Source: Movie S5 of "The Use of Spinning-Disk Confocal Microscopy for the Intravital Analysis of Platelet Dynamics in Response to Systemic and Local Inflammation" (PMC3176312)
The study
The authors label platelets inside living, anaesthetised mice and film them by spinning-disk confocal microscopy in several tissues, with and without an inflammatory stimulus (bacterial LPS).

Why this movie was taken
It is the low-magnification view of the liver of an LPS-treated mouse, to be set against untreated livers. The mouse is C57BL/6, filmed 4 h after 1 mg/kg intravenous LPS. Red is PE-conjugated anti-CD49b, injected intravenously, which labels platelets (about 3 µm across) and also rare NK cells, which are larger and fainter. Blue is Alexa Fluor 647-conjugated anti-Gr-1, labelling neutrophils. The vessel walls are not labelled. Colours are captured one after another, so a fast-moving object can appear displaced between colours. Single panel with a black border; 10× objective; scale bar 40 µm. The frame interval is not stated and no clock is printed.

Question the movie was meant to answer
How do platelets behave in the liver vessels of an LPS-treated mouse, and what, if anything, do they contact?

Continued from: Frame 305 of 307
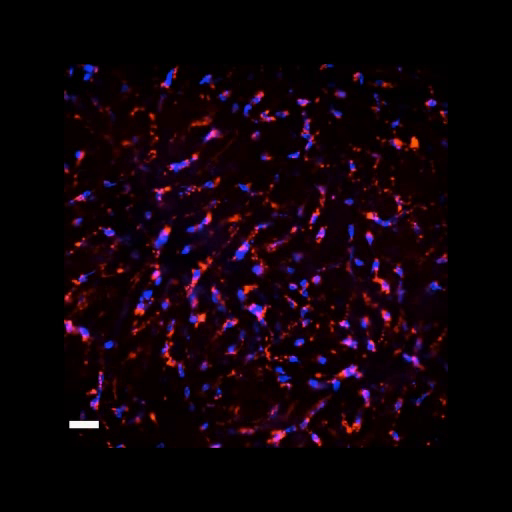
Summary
Four hours after LPS, about 120 Gr-1-positive cells fill the liver sinusoids from the first frame, many elongated by the channels, with platelets on and between them. The movie shows maintenance and remodelling, not onset. The 307 frames hold only about 51 acquired images, each repeated about six times.

The neutrophils are arrested but not frozen. After removing the shared drift of about 11 µm, half of the 72 cells that could be followed throughout end within about 5 µm of their start, while 16 move more than 10 µm, the farthest about 30 µm. Double-positive bodies appear in single steps (frames 20, 62, 182 and 242), probably platelet-bearing neutrophils lodging or clumps being caught; one neutrophil vanishes inside the field (74–80). The long file shortens from about 44 to 23 µm by frame 146 as its end cell separates.

Large CD49b caps persist, whereas strings and bridges come and go. Bright CD49b signal also rises by about 30% by frame 211 while Gr-1 holds steady, so platelets probably accumulate, although background rises as well. Occasional smooth streaks (8, 32, 302) suggest that some sinusoids remain perfused.

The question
Most platelets seen here are held rather than flowing. Over half of the bright CD49b lies within 3 µm of Gr-1 signal, in about 11% of the field, and 17 of the 72 followed neutrophils stay well loaded throughout (compare frames 2, 146 and 302). In the study's untreated liver movie at the same scale, only about 20 Gr-1 cells are present and the CD49b pattern changes much more from image to image, as expected of circulating platelets. One mouse of each kind supports an LPS effect but does not prove it.

Direct adhesion is likely but unproven, because 10× overlap cannot exclude close packing in a narrow channel. The many platelets away from neutrophils may be on endothelium or Kupffer cells, which are unlabelled. With no frame interval, contact times and speeds cannot be given.

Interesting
1. Neutrophils that crawled more than 10 µm carried about a third less CD49b than those that stayed (p about 0.01, 16 cells). One almost bare neutrophil near the convergence elongated and shifted about 15 µm, and another lost its cap as it crawled. Platelets might help to anchor neutrophils, or stationary cells might simply collect more. Exceptions exist: some gained platelets while moving. Deplete platelets after LPS and track crawling.

2. An elongated CD49b patch in the upper left, with almost no Gr-1, persists from frame 1 to 305, and near the left edge a patch stayed after its neutrophil moved off. Persistence is near certain, the anchor unknown: endothelium, Kupffer cell or a small thrombus. Co-label F4/80, CD31 and fibrin.

3. A rounded CD49b body without Gr-1, about 12 µm across, brightens near the lower edge by frame 188, shifts about 8 µm at 224 and is gone by 230. An NK cell fits its size and movement, but it is brighter than expected, so a platelet aggregate is equally possible. NK1.1 with a second platelet marker such as CD41 would decide.

